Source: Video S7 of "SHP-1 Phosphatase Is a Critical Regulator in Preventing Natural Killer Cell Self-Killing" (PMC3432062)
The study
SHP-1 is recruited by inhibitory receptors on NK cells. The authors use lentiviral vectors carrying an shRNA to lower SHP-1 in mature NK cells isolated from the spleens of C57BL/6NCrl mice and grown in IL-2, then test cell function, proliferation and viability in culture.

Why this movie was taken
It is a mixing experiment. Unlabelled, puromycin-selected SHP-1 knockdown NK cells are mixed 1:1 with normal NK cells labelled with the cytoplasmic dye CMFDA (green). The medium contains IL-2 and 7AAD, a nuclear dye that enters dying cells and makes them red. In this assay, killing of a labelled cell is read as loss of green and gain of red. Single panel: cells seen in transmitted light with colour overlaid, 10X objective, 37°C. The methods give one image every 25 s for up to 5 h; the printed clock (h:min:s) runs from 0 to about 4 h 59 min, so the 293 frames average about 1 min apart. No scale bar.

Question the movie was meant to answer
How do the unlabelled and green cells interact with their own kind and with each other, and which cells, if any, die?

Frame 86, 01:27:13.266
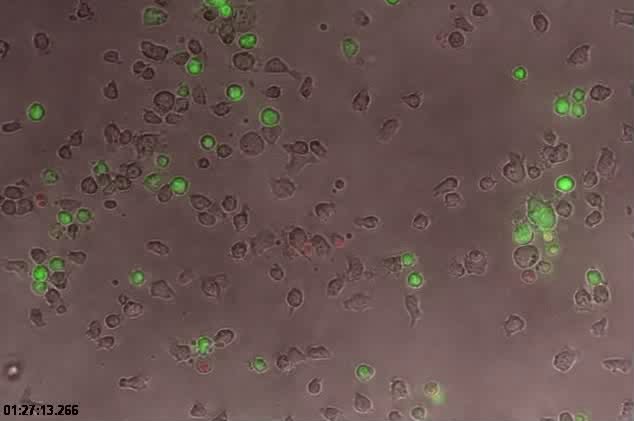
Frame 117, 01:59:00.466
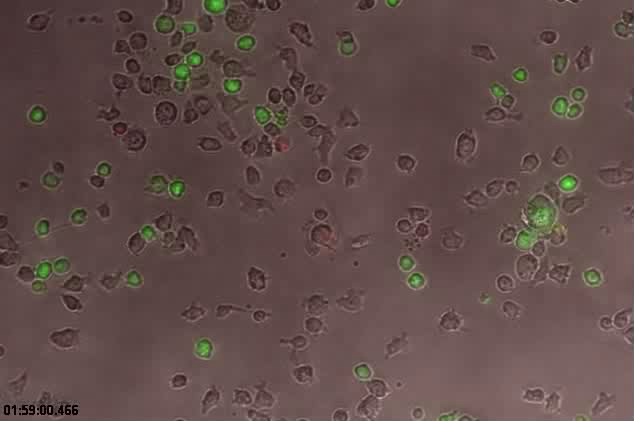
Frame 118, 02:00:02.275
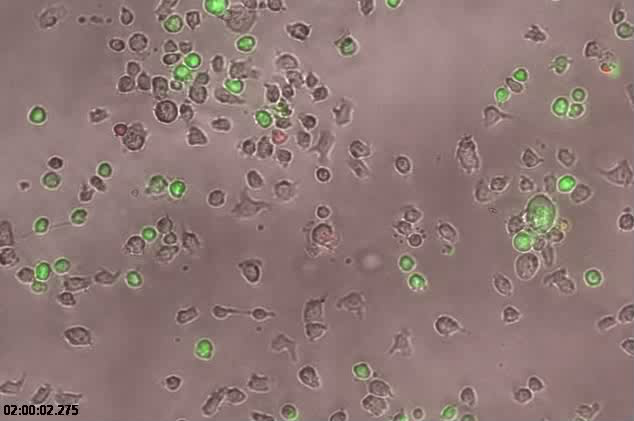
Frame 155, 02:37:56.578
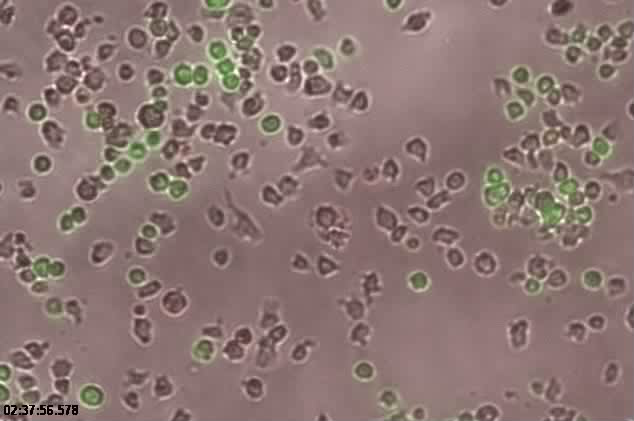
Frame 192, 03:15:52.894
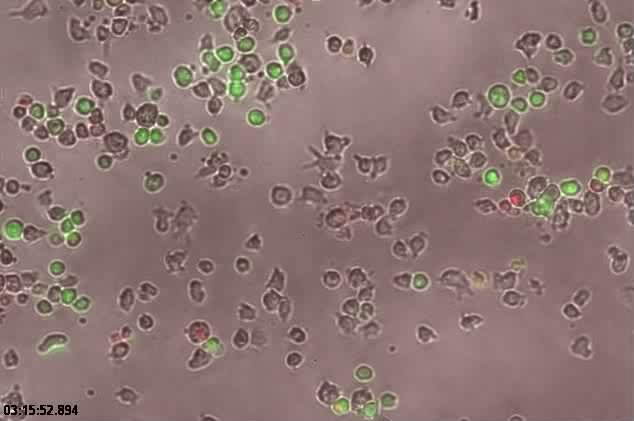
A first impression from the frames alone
One large unlabelled cell seems to hold the central corpse material for over 3 h, possibly as a scavenger. Seen: a large round unlabelled cell lies against the ragged 7AAD-positive material in most sampled images from about 1 h 08 min to 4 h 35 min, far longer than the roughly 20 min contact in the notes. The 7AAD material sits mainly at its edge, is beaded at times, and looks more diffuse over the cell body after about 4 h. Established: 7AAD binds nucleic acid, so engulfed or adherent corpse chromatin can mark a cell that is itself intact. Inference: it may be retaining, nibbling or engulfing apoptotic material, or slowly losing its own membrane integrity. Scavenging would be unexpected for an NK cell, so this could be a macrophage-like cell.

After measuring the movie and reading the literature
One round cell stays beside debris for hours
In this natural killer cell culture one large, round, unlabelled cell stays beside a patch of dead-cell debris for about four hours, but the film cannot show whether it is eating the debris, is merely stuck to it, or is slowly dying.

The observation holds for 1 cell in 1 movie. What cannot be tested comes first: the file has no depth, no cell-type label and no separate 7AAD channel, so engulfment, adhesion and slow death cannot be told apart directly.

A large, round, unlabelled cell in the centre of the field stays beside 7AAD-positive debris for about four hours. Tracking follows one object from about frame 28 to 293, with a weak match in 2 of 266 frames, and sampled crops agree. Contact begins earlier than reported: at frame 34 a beaded red body lies at its upper right, while the round cell was not visibly red just before. Cell and red move together until about frame 124, along a path unlike that of the one comparator cell. Afterwards the pair is nearly still. The outline stays round until about frame 272, then becomes irregular amid other cells.

The red centre of mass lies to one side until about frame 250, sits near the cell's centre in frames 250-272, and shifts again when stained neighbours crowd in. Against simple sticking, red over the cell's middle is higher than in 90-100% of other dark unlabelled cells in every period. Against steady leakage, it rises and falls. Colour is stored in square blocks that cut through the cell, and focus softens near frames 148 and 224, so the claimed change from rim to diffuse staining is not usable. No cup or vacuole is visible, but this resolution could hide one.

Adhesion of remains to a slow cell is the simplest account (about 55%), followed by slow death of the cell itself (about 30%). Scavenging is possible but unsupported.

Repeats are thin. In knockdown movie S6, 1 of 2 corpses in one crop kept an unstained neighbour for nearly 3 h. In the shEGFP control S5, red debris stayed on a large body throughout. Nothing here ties the behaviour to SHP-1 loss.

Figure 6 of the paper boxes this site in panels B and C and reads it as cytolysis and apoptosis. It does not mention persistence for hours. I could not follow single cells between panels A and B through the cluster, which is a caution about this example only.

The nearest opened paper reports that IL-2-activated human NK cells stay attached 110 min on average and sometimes drag targets. This is a longer example of a similar kind, with its cause untested.

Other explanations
1. The round cell itself slowly loses membrane integrity, as the paper's boxes imply: about 30%. For: red over its centre rises from 2.8 (frames 118-148) to 8.0 (250-272) and it looks irregular at 276-293. Against: red was already 7.5 in frames 90-118 and fell again to 4.2 in 272-293; it stays below the brightest cells (13-16); block colour from touching debris can mimic it. Needed test: raw 7AAD inside the cell; cannot be run on this file.
2. Active scavenging, by a macrophage-like contaminant or an NK cell: about 12%. For: large slow cell with red next to and over it. Against: no cup or closing vacuole in the crops, though 10X resolution and compression could hide them; cells were negatively selected, IL-2-grown and, for the unlabelled ones, puromycin-selected, which makes macrophages less likely but does not exclude them.
3. Prolonged killer-target synapse with failed detachment: not separable from sticking; the killing event was not seen; counted within the best explanation.
4. Successive different cells, or drift: about 3%; against it checks.

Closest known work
Nearest opened result: PMC3945532 (passages). Same: IL-2-activated NK cells stay conjugated 65 min and attached 110 min on average, occasionally dragging targets. Differs: human NK cells, tumour targets, normal SHP-1, mean shorter than about 4 h. Left as new: one longer example beside debris in a SHP-1 knockdown mix, cause unknown.
PMC3432062 (source, opened): same cell boxed in Figure 6 and read as killing; persistence not reported.
PMC8231098 and PMC10427869 (search results only, not opened): trogocytosis, i.e. membrane transfer rather than holding a corpse.
PMC5797608 (search result only, not opened): macrophage clearance of apoptotic cells.

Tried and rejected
Brightness-normalised sector measurement: followed the compression blocks; focal inside values of 0.02-0.09 overlapped the comparator's 0.02-0.055, so it did not separate inside from outside. Fixed red threshold: found almost nothing at the centre despite visible red, so not used as a negative. Whole-field registration as drift: affected by moving cells; one comparator cell used as well. First ranking run returned no output; repeated on every third frame. Tracing before frame 26 failed in the cluster. Searches for prolonged contact or detachment, corpse uptake or trogocytosis and SHP-1 fratricide gave no direct match in the listed openings. Contact times of other corpses in this movie were not counted.

